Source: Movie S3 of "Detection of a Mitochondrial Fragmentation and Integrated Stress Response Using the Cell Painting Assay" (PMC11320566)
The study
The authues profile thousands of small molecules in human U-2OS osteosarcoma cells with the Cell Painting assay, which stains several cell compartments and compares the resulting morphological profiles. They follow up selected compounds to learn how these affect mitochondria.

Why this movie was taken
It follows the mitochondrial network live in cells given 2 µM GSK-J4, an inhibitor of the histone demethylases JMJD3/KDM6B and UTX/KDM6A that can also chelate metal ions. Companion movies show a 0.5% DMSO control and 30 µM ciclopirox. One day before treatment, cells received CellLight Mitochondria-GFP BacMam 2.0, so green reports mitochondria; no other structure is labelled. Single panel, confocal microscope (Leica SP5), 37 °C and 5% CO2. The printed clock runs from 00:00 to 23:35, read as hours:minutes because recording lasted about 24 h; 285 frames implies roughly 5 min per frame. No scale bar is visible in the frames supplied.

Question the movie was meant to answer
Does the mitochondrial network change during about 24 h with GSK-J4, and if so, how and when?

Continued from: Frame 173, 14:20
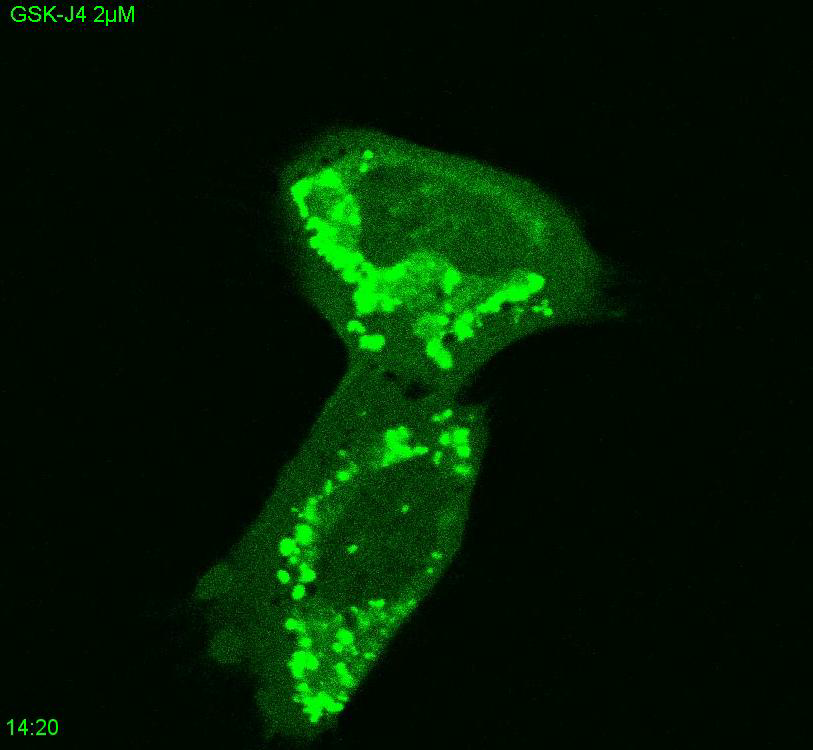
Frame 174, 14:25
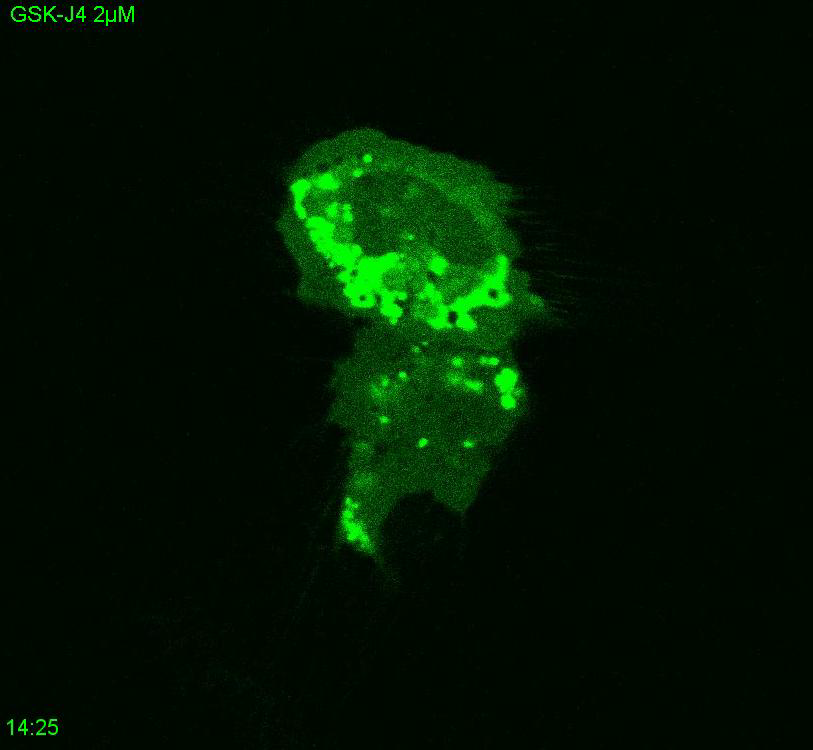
Both cells contract abruptly, within one five-minute interval, far faster than the earlier hours of gradual retraction, and their combined outline falls by about 40%. The lower cell loses much of its outline, leaving a ragged edge and a narrow tail with mitochondria at its tip. The upper cell pulls in the side bearing its former process, where fine strands now fan out. These look like retraction fibres, membrane still anchored at old adhesions, so a focus shift alone cannot explain the smaller outline. Actomyosin contraction with adhesion failure probably drives this; delayed drug toxicity or early apoptosis is possible, but the simultaneity also allows an outside disturbance.

The upper cell's mitochondria remain a clumped perinuclear band, now with small round gaps that could be vacuoles or mitochondrial rings. Many of the lower cell's mitochondria and its clear nuclear outline disappear, probably lifted out of the section as the cell rounds up. Remaining GFP stays punctate, so matrix leakage is not evident.

The notch and gaps between the cells are no longer visible, so their separation has paused or is hidden as the contracting bodies press together.

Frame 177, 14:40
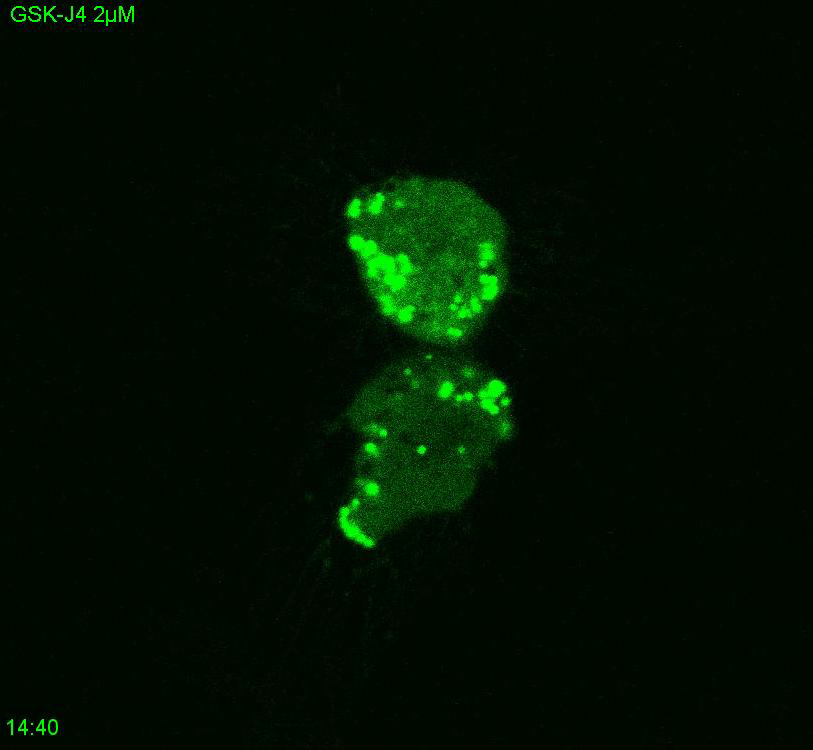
The upper cell now rounds up, continuing the contraction that began minutes ago. It shrinks steadily into a smooth, compact body by 14:40, leaving fine strands radiating around it that support the retraction-fibre reading. Together the two cells now cover about 40% of their outline at 14:20. The lower cell also smooths its ragged edge and shortens its tail, but stays irregular. A dark cleft opens between them by 14:40, so the cells are separating again.

The upper cell's mitochondrial band splits into rounded clumps along opposite sides, and its small dark gaps are lost. Fission and swelling could contribute, but rounding also lifts organelles out of the section. Matrix GFP remains punctate.

The upper nuclear outline fades by 14:30. With fast rounding, this raises entry into mitosis, when the envelope breaks down and mitochondria normally fragment; a section missing the nucleus, or early cell death, fits too. The soluble haze is still as bright as before the contraction, so the plasma membranes have apparently not yet become leaky. Near-simultaneous rounding could mean sister cells in step or a shared insult.

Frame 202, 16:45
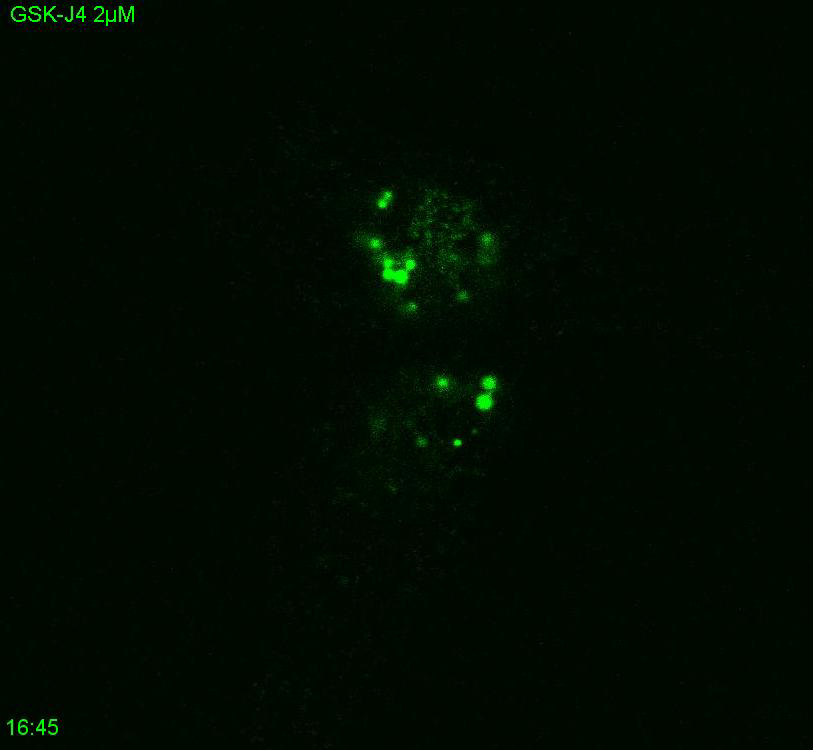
Both cells have most likely died, with their plasma membranes becoming permeable. Soluble GFP starts to fade in both from 14:45, nears its floor in the lower cell by 15:00 and in the upper one by about 15:05 to 15:10. Up to 14:55 the mitochondria stay sharp while the haze fades, so defocus alone explains this poorly. Small cytosolic proteins escape through a ruptured membrane, whereas matrix GFP stays behind inner membranes that are still intact. Acid quenching of GFP is a less likely alternative.

The mitochondria in the section are isolated spheres, consistent with swelling after ion balance and ATP fail. From about 15:05 they hold nearly fixed positions, whereas earlier they rearranged within minutes, so transport has apparently stopped. Their brightness fluctuates without a clear trend. The lower cell's large bodies vanish at 15:00 and return by 15:05, so the focal plane also shifted and some losses were optical.

Neither cell divided or respread, so the mitosis I raised now looks unlikely. Rounding before permeabilization fits apoptosis with secondary necrosis, or primary necrosis; GSK-J4 toxicity, light damage or another shared insult could be responsible.

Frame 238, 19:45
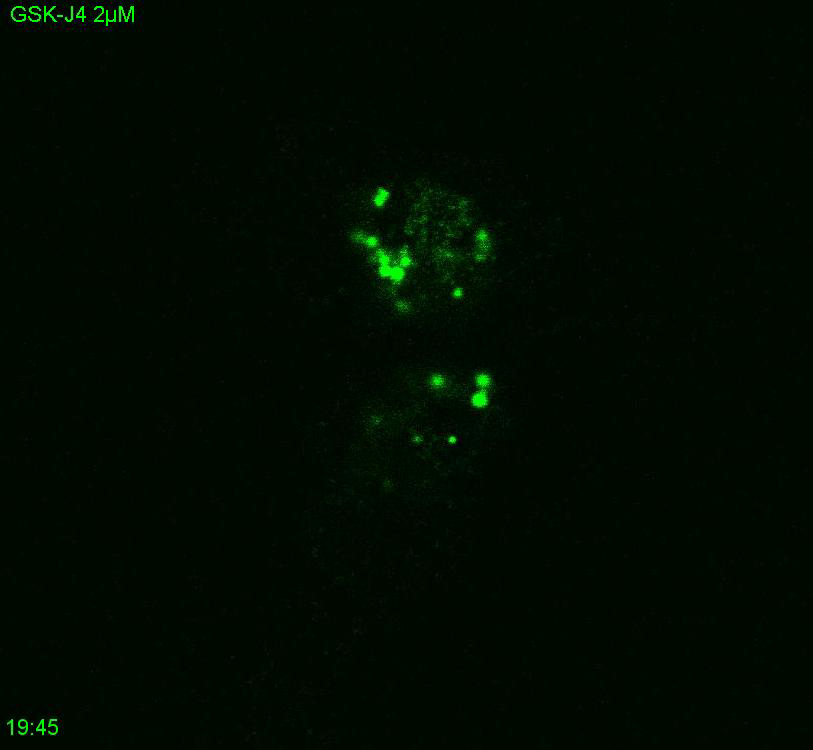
The cells remain dead in all visible respects: for three hours their mitochondria neither move independently, divide, fuse nor rebuild a network. The swollen spheres keep nearly the same spacing within and between both cells, and the small shifts they share are probably stage or sample drift. Living mitochondria would rearrange over this time, as these did earlier within minutes, so the lasting stillness strengthens the case for lost ATP-driven transport and against a reversible pause.

Most spheres stay about as bright as at 16:45, apart from fluctuations shared by many of them that suggest small focus changes, so there is little bleaching or leakage. Continued retention fits sealed inner membranes, but GFP aggregated or fixed inside the matrix would also stay, and its fluorescence does not require membrane potential. The upper cell's paired bodies look more merged, and one tiny lower-cell grain fades, but slight focus changes could explain both. The upper cell's faint granular patch also persists, perhaps residual GFP bound to cell remnants.

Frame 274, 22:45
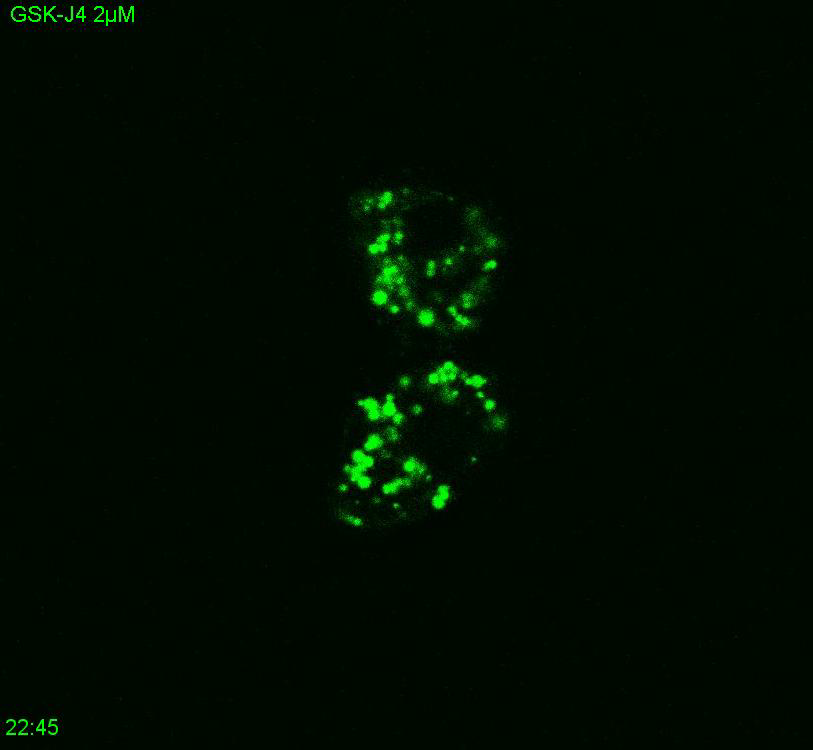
The cells remain dead, and many of their swollen mitochondria were hidden from the earlier optical section. The spheres hold still until 22:00; by 22:10, after an image missing at 22:05, dozens more appear at once, mostly in the lower cell, then keep their positions to 22:45. Dead cells could not make, import and distribute so much GFP within ten minutes, so the section most probably shifted to another level of the cell bodies.

This level gives a fuller view of the end state: separate spheres and short clumps, with no tubular network. Soluble haze is nearly absent here too, which supports plasma-membrane permeabilization, while matrix GFP persists in most visible bodies. Each cell's mitochondria surround a dark oval, probably a residual nucleus, although its chromatin is unlabelled. The upper cell's fading nuclear outline at 14:40 was therefore more likely a missed section than mitotic envelope breakdown.

The sparseness of the spheres before 22:00 was thus mostly optical. The shared final form still cannot separate GSK-J4 toxicity from light damage.

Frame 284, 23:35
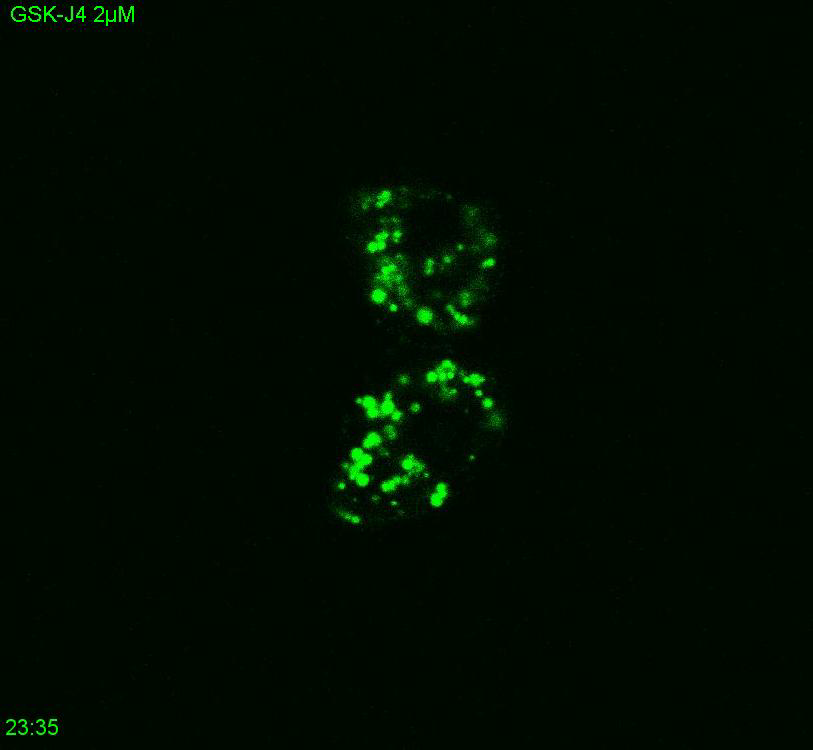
Both cells stay dead to the end of the recording, with no visible change in their mitochondria. Dozens of swollen spheres and short clumps keep the same spacing for 50 minutes, apart from a slight drift shared by both cells. This fuller section makes the stillness more convincing than the few spheres seen earlier: neither transport, fission nor fusion is visible. The GFP stays in the spheres, but a sealed or aggregated matrix can hold it without respiration, so brightness is no sign of function.

Each cell remains one compact body around a single dark oval. That gives no sign of break-up into apoptotic bodies and slightly favours necrosis, though apoptosis followed by membrane rupture still fits.

Over the movie, already short mitochondria clustered near the nuclei, the lower cell's arc broke up from about 08:25 and its pieces rounded by 13:25, and all became immobile spheres after the abrupt contraction at 14:25. In the companion DMSO movie most cells keep long tubules to the end at the same frame interval, so the early remodelling probably reflects GSK-J4 more than imaging alone, while the final spheres probably reflect death. With two cells this remains a likelihood.

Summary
Two apposed U-2OS cells carry GFP imported into the mitochondrial matrix, so the reporter shows the shape and position of mitochondria set by fusion, fission and transport. It does not report respiration. Both cells began with many short rods and grains (00:00). The lower cell retracted one margin at 00:30. By 07:50 the mitochondria had gathered into fewer, thicker clumps and beaded chains beside the nuclei, still changing shape within minutes. The upper cell pulled in its process, mainly at 08:50–09:10. The lower cell's chain broke from about 08:25 and its pieces rounded by 13:25. Soluble GFP haze rose about tenfold in both nuclei from 03:30 to 14:00.

At 14:25 both cells contracted abruptly, and by 14:40 they were compact, with fine strands probably marking old adhesions. Soluble GFP faded from 14:45 and was nearly gone from the lower cell by 15:00 and the upper by about 15:05–15:10, most likely through permeable plasma membranes. Matrix GFP stayed in immobile spheres until 23:35, so both cells had probably died. The dark interval at 08:10 and the extra spheres from 22:10 were optical.

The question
Yes for these two cells, though the start of the change is not captured. The mitochondria were already short and separate at 00:00, whereas most cells in the DMSO and ciclopirox movies had long tubules then; the drug may have acted before the clock started, or these cells were already stressed. From there, dispersed rods became perinuclear clumps and chains by 07:50, and the lower cell's broke up and rounded between 08:25 and 13:25, all before any sign of death. Spheres after 14:40 accompany rounding and death, so they should not be counted as a specific network response. Clumping cannot be told from fusion here.

Most DMSO cells kept tubules for 24 h at the same frame interval, so repeated imaging and BacMam alone explain the change poorly, if light dose was equal. Ciclopirox, another metal chelator, also led to perinuclear gathering, then fragments and stronger haze. This fits metal binding as a shared route but does not prove it. GSK-J4 activates the mitochondrial stress sensor HRI in other cells (PMC7907191). Two cells in one section limit the claim.

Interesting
First, both cells contracted within the same five minutes after about 14 hours. A shared trigger, such as a medium disturbance or a signal between touching cells, could explain this, as could sister cells with similar drug responses. The timing is clear; the cause is not. Unilluminated treated wells, sparse cells and a caspase reporter would help.

Second, soluble GFP rose about tenfold for ten hours before death, by a similar factor in both cells. Cell thickening is unlikely to do that within one optical section. The DMSO field showed no such rise and the ciclopirox cells did, so weakened import as membrane potential falls is a fair candidate; differing BacMam expression is not excluded. TMRM imaging, and blocking new GFP synthesis, would separate these.

Third, the mitochondria held matrix GFP for over eight hours after the cytosol lost its own. Inner membranes may have outlasted the plasma membrane, or GFP may have aggregated. Retention is fairly certain, its mechanism uncertain. Propidium iodide would time plasma-membrane failure, and photobleaching part of a sphere would test whether its GFP still diffuses.

